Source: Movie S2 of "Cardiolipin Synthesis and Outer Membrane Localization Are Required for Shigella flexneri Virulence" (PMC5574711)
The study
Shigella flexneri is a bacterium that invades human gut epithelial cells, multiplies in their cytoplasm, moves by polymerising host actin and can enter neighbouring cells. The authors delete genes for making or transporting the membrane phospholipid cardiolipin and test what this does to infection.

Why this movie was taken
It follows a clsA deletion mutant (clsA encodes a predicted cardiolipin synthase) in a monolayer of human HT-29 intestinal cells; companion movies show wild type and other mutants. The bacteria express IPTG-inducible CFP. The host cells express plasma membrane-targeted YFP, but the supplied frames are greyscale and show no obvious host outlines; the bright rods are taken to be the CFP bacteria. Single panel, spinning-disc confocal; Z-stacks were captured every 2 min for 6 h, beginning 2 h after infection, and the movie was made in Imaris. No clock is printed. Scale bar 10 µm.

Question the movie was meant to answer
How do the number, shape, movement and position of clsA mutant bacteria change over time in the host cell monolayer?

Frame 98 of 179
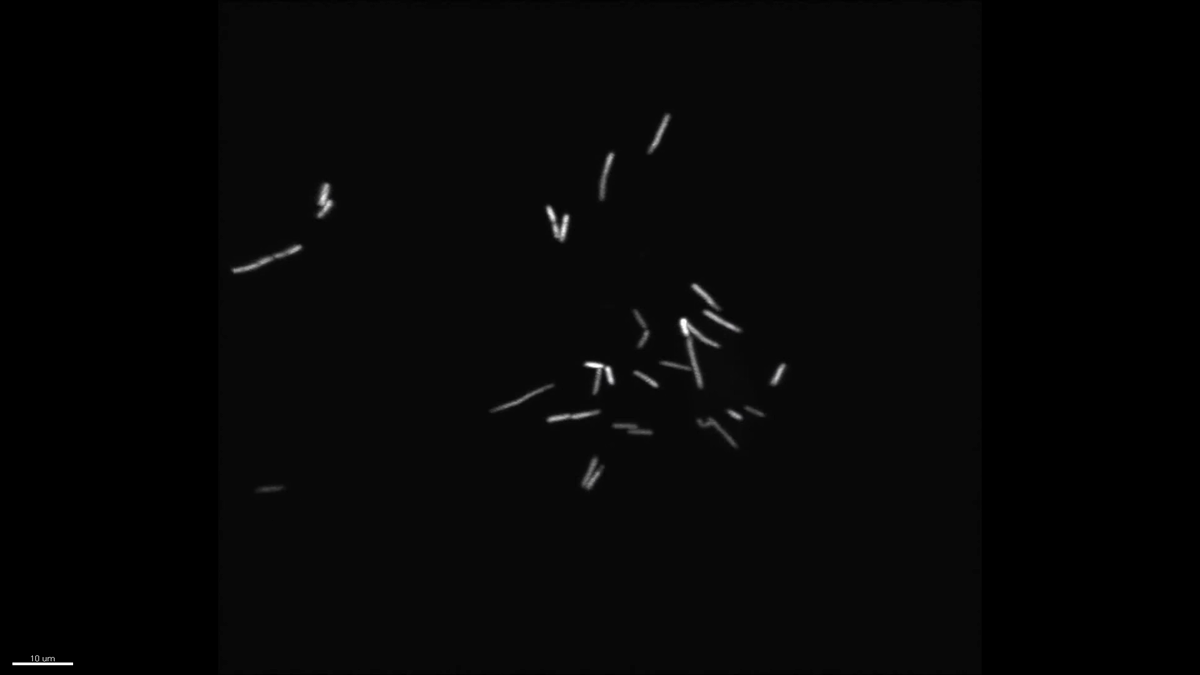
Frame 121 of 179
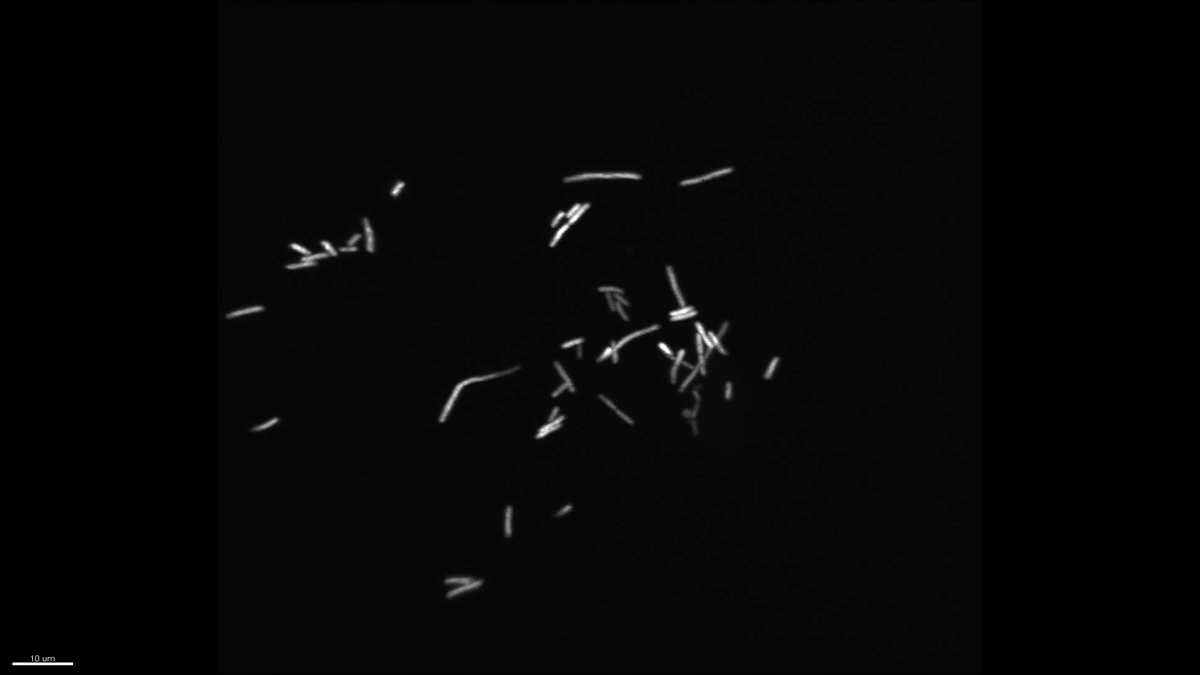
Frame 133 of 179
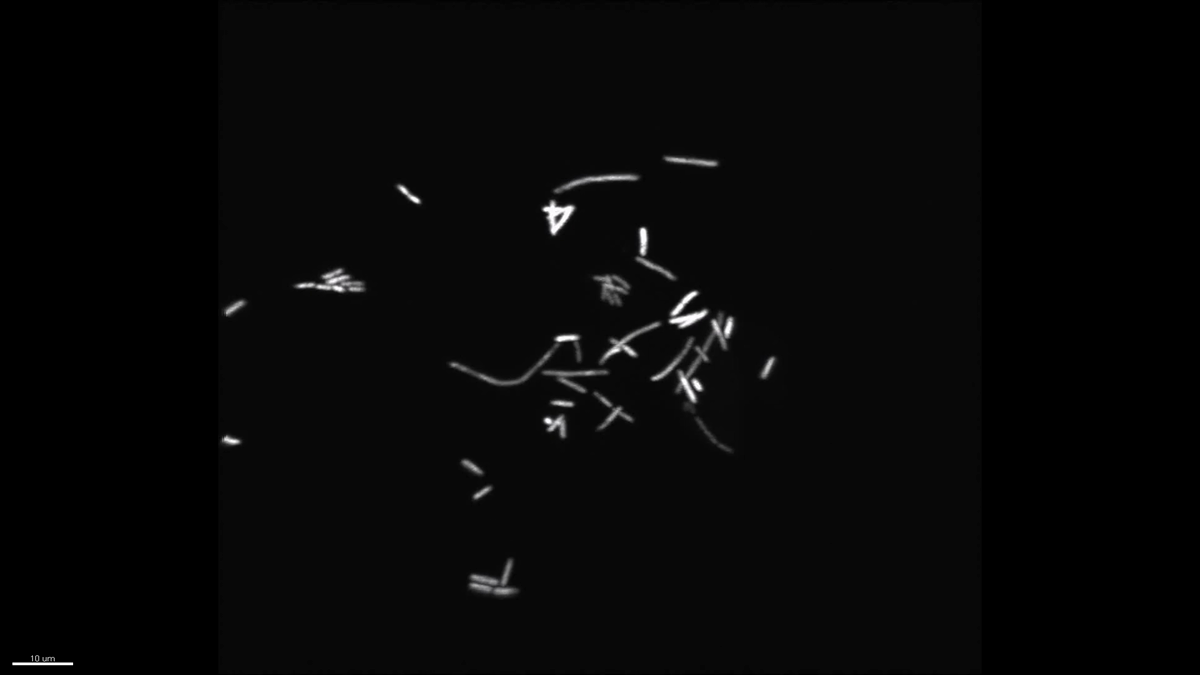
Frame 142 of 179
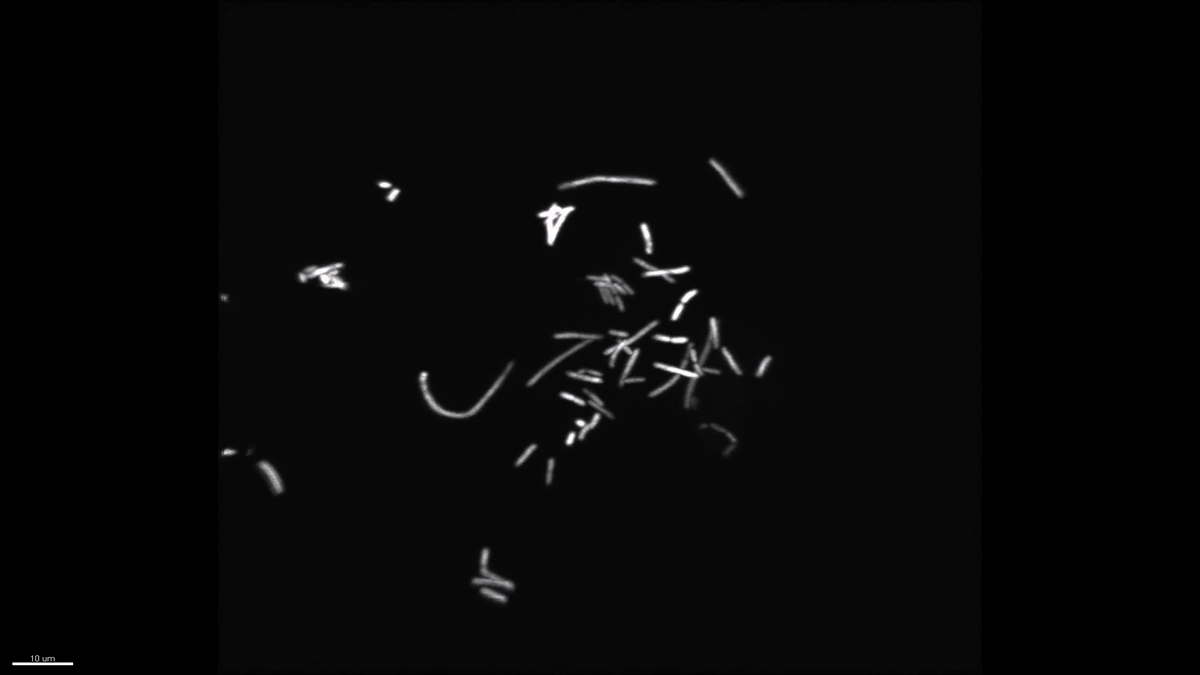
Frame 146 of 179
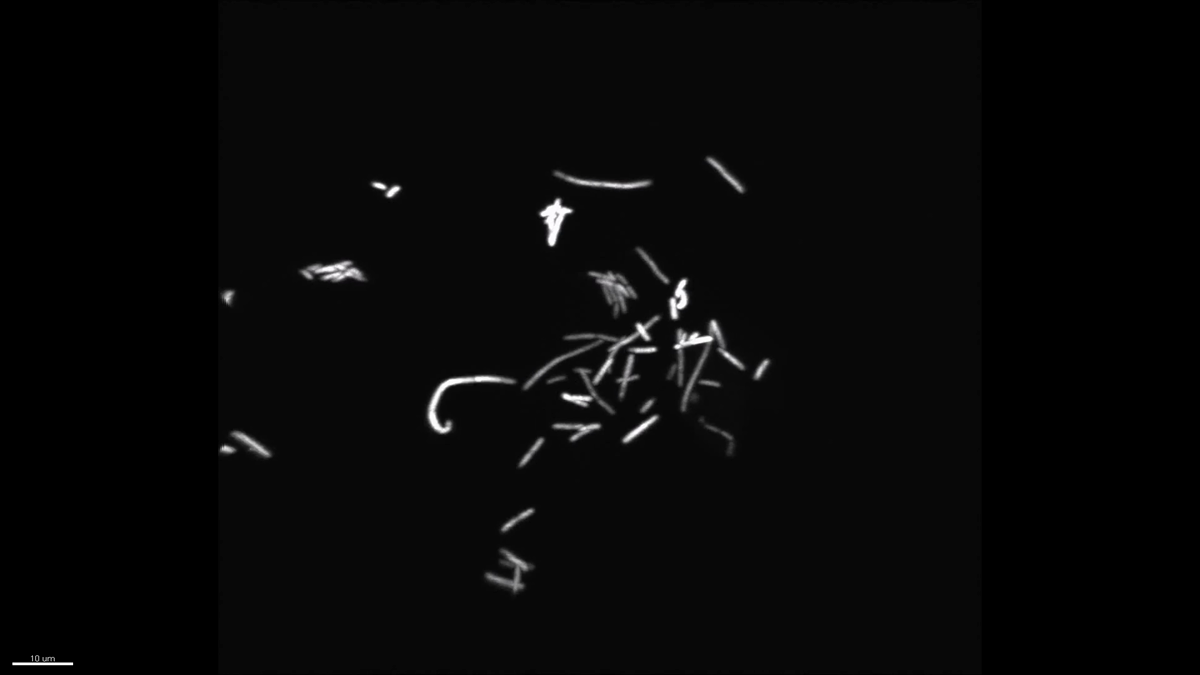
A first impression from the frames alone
One clsA mutant grows into an undivided filament of about 40 µm while neighbouring bacteria keep dividing. Seen: a body of about 11 µm (frame 98) reaches about 17 (121), 22-23 (142), 32-33 (160-166) and about 40 µm (177) with no lasting CFP gap, while short rods nearby resolve into sisters. The notes report almost no wild-type bodies above 9 µm at a comparable stage. Established: cardiolipin is enriched at poles and division sites and can influence division proteins. Inference: losing this synthase makes division fail in a minority of a clonal population, as if septation had a threshold that other synthases usually let the cell pass. Why only some cells fail is unexplained.

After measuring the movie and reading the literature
Some clsA mutant bacteria become undivided filaments
In one movie of a Shigella mutant lacking its main cardiolipin-making enzyme, one bacterium grows from about 12 to 35-40 µm without visibly dividing while short neighbours divide, which is the filamentation the authors themselves report.

First, what could not be tested. There is one movie per strain, no complemented-strain movie, and no membrane, FtsZ or DNA marker. The cause and the state of septa are therefore untested.

The observation itself is real. A bacterium of about 12 µm at frame 98 becomes a bending filament of about 35-40 µm by frames 160-179. It was measurable in 63 of 82 frames; through frames 164-176 it touches the group and is followed by eye only. Its length doubles in 73-86 min, alongside bacterial area in this field (87 min) and in the wild-type field (84 min). It keeps pace with the bacteria around it, but all are slower than the 24 min between early divisions in Fig. 6A and the roughly 30 min in Table S1, so 'normal growth' is not claimed. Neighbouring rods divide, by eye.

Is it a chain? Evidence against my reading: 85% of clsA bodies of 13-60 µm have a dip over 15%, and the giant shows up to five in a frame. Late saturation may hide others. Evidence for it: the dips do not last, and 5 frames contain dip-free stretches of 31-39 µm. The same test finds dips in 74% of wild-type bodies of 6-9 µm and 9 of 9 of 9-13 µm, and wild-type and pbgA stretches never exceed 7.6 µm. Closed cross-walls without constriction remain possible.

Counts across strains are less clean than a simple clsA effect. Bodies over 9 µm, as repeated sightings, are 47/290 in clsA, 3/515 in wild type, 8/49 in pbgA and 9/364 in vpsC. The pbgA bodies are gapped chains, but vpsC has one smooth body, dip-free to 11.7 µm. In clsA, 3 filaments were followed, not one.

The interpretation is partly supported. A clsA-associated division defect fits wild type and pbgA. The threshold idea, and passage by other synthases, has no support here; the authors detect no cardiolipin in the clsA mutant. Why only some cells fail is unknown.

The source paper reports the filaments from this movie in its abstract, Results and Fig. 6, and proposes MinD and osmotic stress proteins. Only measurements are added. Filaments that grow, revert or die are known in uropathogenic E. coli. One of the 3 filaments dims and buckles within about 4 min; that is a single event and a lead only. Interest is low.

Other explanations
(1) Chain of attached rods. For: dips over 15% in 85% of clsA bodies of 13-60 µm, up to 0.45 in the giant; saturation may hide dips. Against: 5 frames with 31-39 µm dip-free; pbgA and wild-type chains never exceed 7.6 µm. About 8% for resolvable cells; closed unconstricted septa about 20%, untested.
(2) End-to-end overlap of separate bacteria. For: frames 164-176 are unmeasured. Against: it bends and coils as one body and is again 36-44 µm at 177-179. About 2%.
(3) General intracellular or imaging stress as an important contributor. For: vpsC, another lipid mutant that the paper says replicated normally, has one long smooth body; WT has rare bodies up to 16.1 µm. Against: no WT body is dip-free beyond 7.6 µm. About 25%.
(4) Secondary mutation or preparation difference. Complementation restores 16 h focus size (Fig. 5D), not shown for filamentation. About 10%, untested.

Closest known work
PMC5574711 (opened; source and nearest): same movie, same filaments, same division conclusion. Left as new: only measurements (lengths, elongation rate, gap test), plus an unreported collapse and one long vpsC body.
PMC9233674 (opened in passages): uropathogenic E. coli filaments from infected bladder cells; some grow long before dividing and some do not survive; not cardiolipin mutants.
PMC6299245 (opened in passages): cardiolipin at Shigella division sites recruits septins; its filaments come from cephalexin or SulA.
PMC3940911 (abstract only): peptides that perturb cardiolipin in E. coli give oversized cells, perhaps by a division defect.

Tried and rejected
Scale bar and colour-bar label first counted as '10 µm bodies'; removed in the final count. First length formula read about 1 µm long. A long upper-left body (frames 97-108) as a filament resuming division: joins are already visible and rods slide over each other, so not claimed. The final measurement once returned no output and was rerun. The automatic track of the earlier 19 µm filament failed when rods crossed it. Diffuse CFP release could not be measured because background is clipped at 8. My earlier statement that elongation is 'near normal' is withdrawn: Table S1's 66 and 68 appear to be invasion percentages with DOC, not doubling times.

